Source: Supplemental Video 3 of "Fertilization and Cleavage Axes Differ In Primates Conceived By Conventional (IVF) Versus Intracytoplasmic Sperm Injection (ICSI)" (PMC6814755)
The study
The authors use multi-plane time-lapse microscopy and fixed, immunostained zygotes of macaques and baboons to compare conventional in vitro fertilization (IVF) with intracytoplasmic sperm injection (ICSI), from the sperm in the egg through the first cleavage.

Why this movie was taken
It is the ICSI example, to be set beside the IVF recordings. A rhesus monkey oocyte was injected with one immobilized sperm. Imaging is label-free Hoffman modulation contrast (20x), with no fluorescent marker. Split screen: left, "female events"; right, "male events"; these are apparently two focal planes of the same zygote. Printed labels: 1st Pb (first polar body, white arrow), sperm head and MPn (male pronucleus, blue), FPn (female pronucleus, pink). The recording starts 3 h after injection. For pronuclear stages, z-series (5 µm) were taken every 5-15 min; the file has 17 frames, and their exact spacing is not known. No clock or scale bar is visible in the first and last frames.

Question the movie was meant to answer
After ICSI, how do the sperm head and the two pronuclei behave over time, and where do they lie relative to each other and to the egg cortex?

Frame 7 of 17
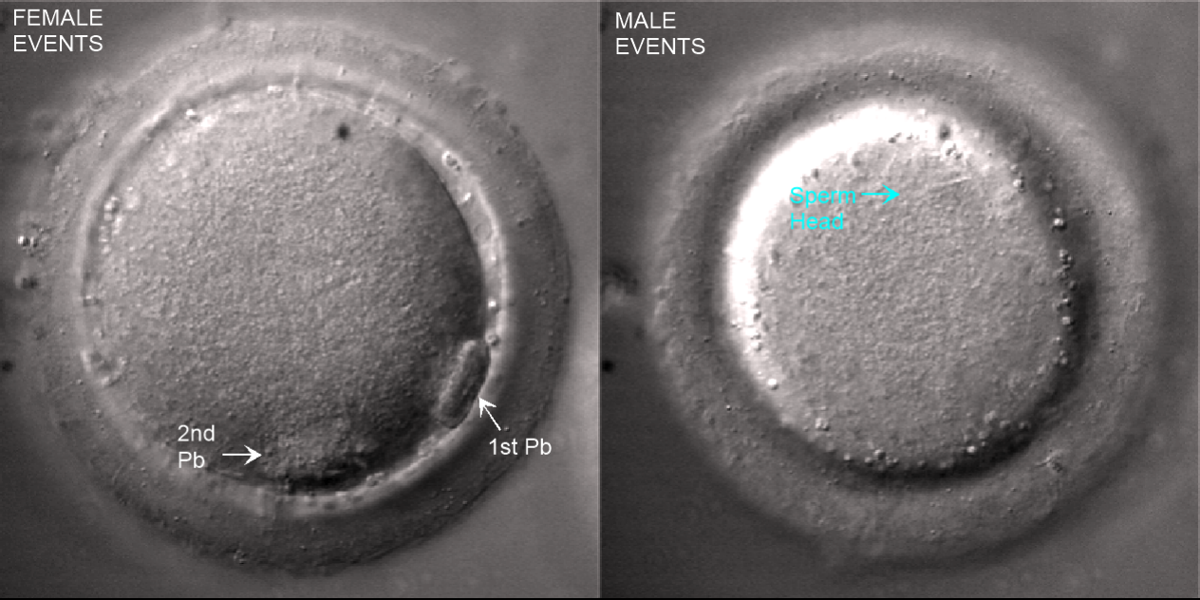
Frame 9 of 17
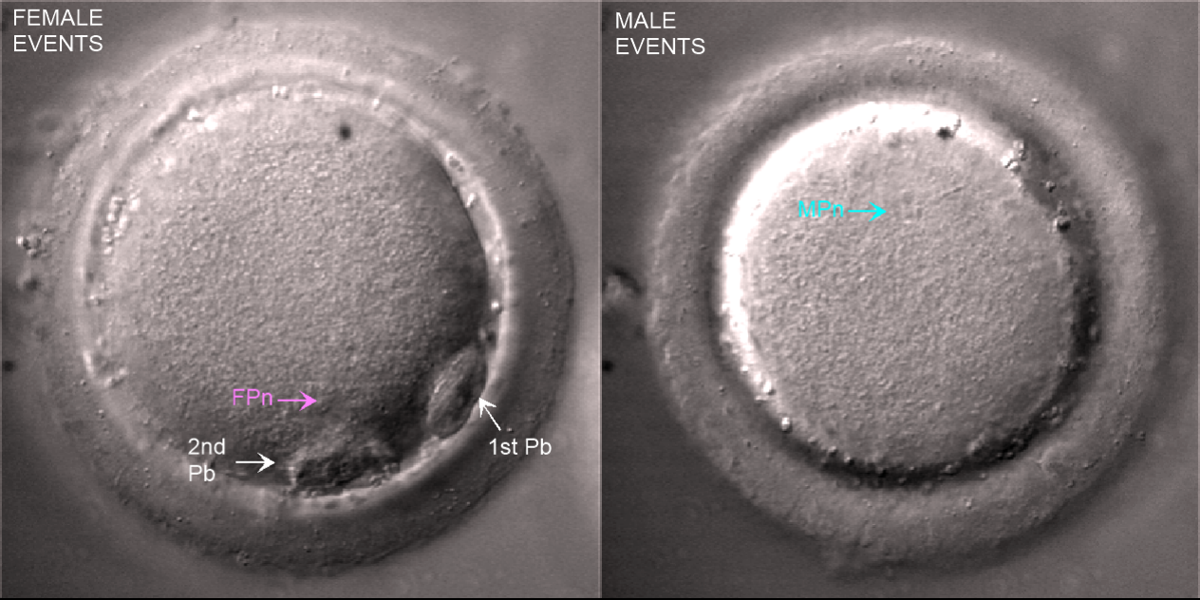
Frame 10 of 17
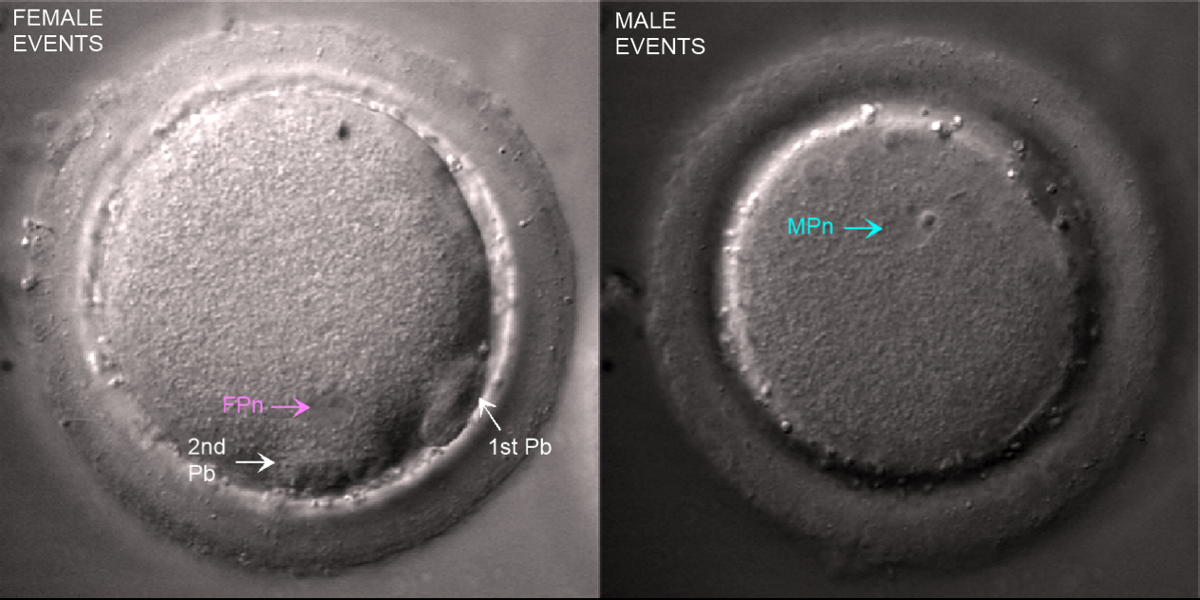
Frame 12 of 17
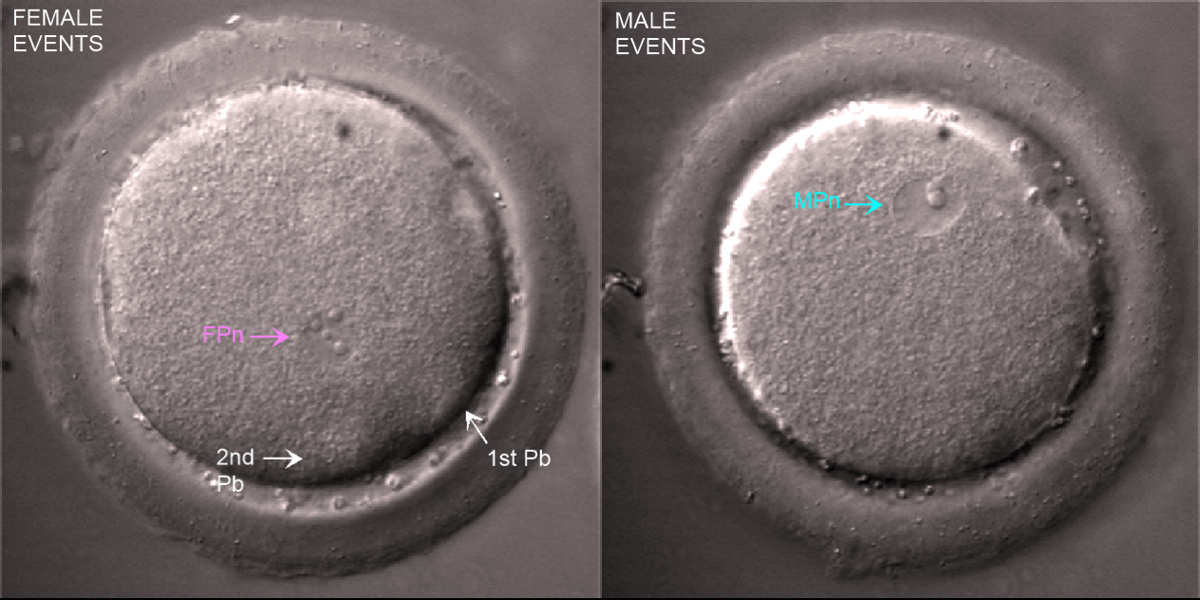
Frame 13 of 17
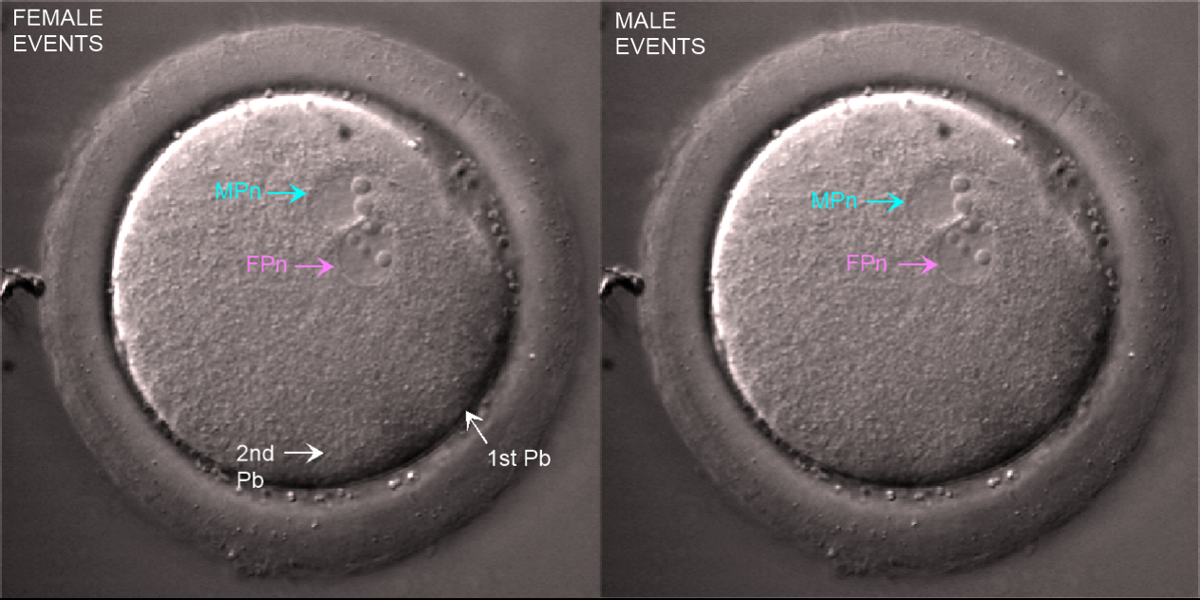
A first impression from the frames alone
A cortical flat forms before the pronuclei are visible, and the joined pair later docks against it. Frames show: the egg surface is drawn away from the zona by frame 7, before either pronucleus is labelled. The flat persists. From frames 13 to 17 the pair moves outward to that surface and turns until both pronuclei lie along it. The order argues against the pronuclei pulling the surface in from the start. Inference: this may be a cortical domain with altered actomyosin tension or cortical dynein that attracts the pair, or a shared cause may set both sites. Chance remains possible in one zygote.

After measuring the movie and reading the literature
Egg surface flattens before pronuclei settle beside it
In one monkey egg fertilized by sperm injection, part of the surface pulled away from the shell before the two parental nuclei were labelled and the nuclei later settled beside that side, but in two of three other injected eggs the two sites lay apart, so this is probably ordinary egg shape change plus known nuclear behaviour.

What counts against the claim comes first. A cortical domain that attracts the pronuclei would need live cytoskeletal labels or a cut, and neither exists here. The one test available, whether gap and pair share a sector in other ICSI movies, came out against: 2 of 3 have them apart and 1 is a loose match. The main movie is one zygote.

Much of the observation is in the pixels. In the female panel the upper-right gap between egg and zona is 12 px in frame 1 and 28-30 px in frames 7-8, before either pronucleus is labelled. In frames 13-17 the pair's midpoint goes from 94 to 41 px from the surface, and its axis from 16 degrees off the flat to parallel within error.

Three parts are weaker than stated. The start cannot be dated: the female panel is at another focus in frames 2-6, and frame 7 comes just after the second polar body is labelled. Persistence is not followed in one plane: the early gap shrinks to 18 px by frame 11, then the female panel moves to the male plane, which has its own notch in that sector from about frame 9. And the male pronucleus was already in the neighbouring sector, with the pair nearly parallel to the surface when it met.

In Video 4 the gap is by the second polar body while the pair sits against the zona elsewhere. In Video 7 they are on different sides. In Video 5 the pair lies at the edge of a flat. A centrally injected rhesus zygote docks para-tangentially with no visible flat in its panels. The IVF egg of Video 2 has no visible zona and cannot test a gap.

The ordering argument is also weak, because a sperm aster can act before a pronucleus is visible. The authors tie contractions to aster assembly and mark the axoneme between male pronucleus and upper-right surface. That link is inference here.

The paper reports para-tangential docking, shape changes and contraction cycles, and suggests shape may influence alignment; its Fig. 2A shows this flat without remark. Zygote shape cycles under the zona are known in mouse, and a flattening cone there moves the male pronucleus inward, the opposite direction.

I conclude, at about 65%, that activation-related withdrawal and known cortical attraction share a sector in this zygote by proximity or chance. A shared aster cause is about 20%. Plotting gap angle against pair angle in the authors' z-series of 52 cortical ICSI zygotes would decide between chance and association.

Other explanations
1. Shared cause through the sperm aster or axoneme (about 20%). FOR: the authors date contractions to aster assembly from the sperm base and attribute them to aster-cortex contact; Fig. 2 A3-A5 marks the axoneme between male pronucleus and upper-right surface. This weakens the ordering argument, because an aster can act before a pronucleus is visible. AGAINST: no microtubule marker; the early flat is in a different focal plane from the sperm. Untested.
2. Injection or shape scar (about 7%). FOR: a persistent debris-filled notch in an injected egg. AGAINST: injection site unmarked; frame 1 at 3 h shows little gap. Untested.
3. Pre-formed cortical domain that attracts the pair (first reader, about 5%). FOR: order and position in this zygote, loosely Video 5. AGAINST: Videos 4 and 7 and Fig. 2B; no actin, myosin or dynein label.
4. Focal-plane artefact for the whole flat (about 3%). FOR: female plane changes at frames 2, 7 and 12-13. AGAINST: sharp oolemma-zona gap in frames 7-10 and in both panels in frames 13-17.

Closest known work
Nearest: PMC6814755 (source, opened): same zygote, same docking, shape changes suggested to influence alignment; it does not describe the local flat. PMC8713988 (opened, passages): mouse zygotes show rounder-distorted-rounder shapes that alter the space under the zona, sporadically also abnormal human zygotes; no link to a docking site in the passages read. PMC7864974 (opened, passages): in mouse a flattening fertilization cone and local actin move the male pronucleus inward; local cortex-pronucleus coupling, but in the opposite direction and cone-based, whereas the primate authors saw no cone. PMC7072840: search result only, not opened. Left as new: the measured order and sector match in one zygote, which does not hold across the other movies.

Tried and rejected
Whole-artefact reading: rejected, because the gap is measured in sharp frames and seen in both panels. A full-circumference automatic outline was not attempted, because Hoffman shading reverses edge polarity around the egg; the tracer was used in one sector of frames 1 and 7-11, so no numerical control sector exists in the main movie. Frames 13-17 were hand-traced with jitter errors. Dating the onset within frames 2-6 was given up because of the focus change. No circle-fit statistics in other movies; positions were read from polar plots and frames. No docking speed, because frame spacing is unknown.

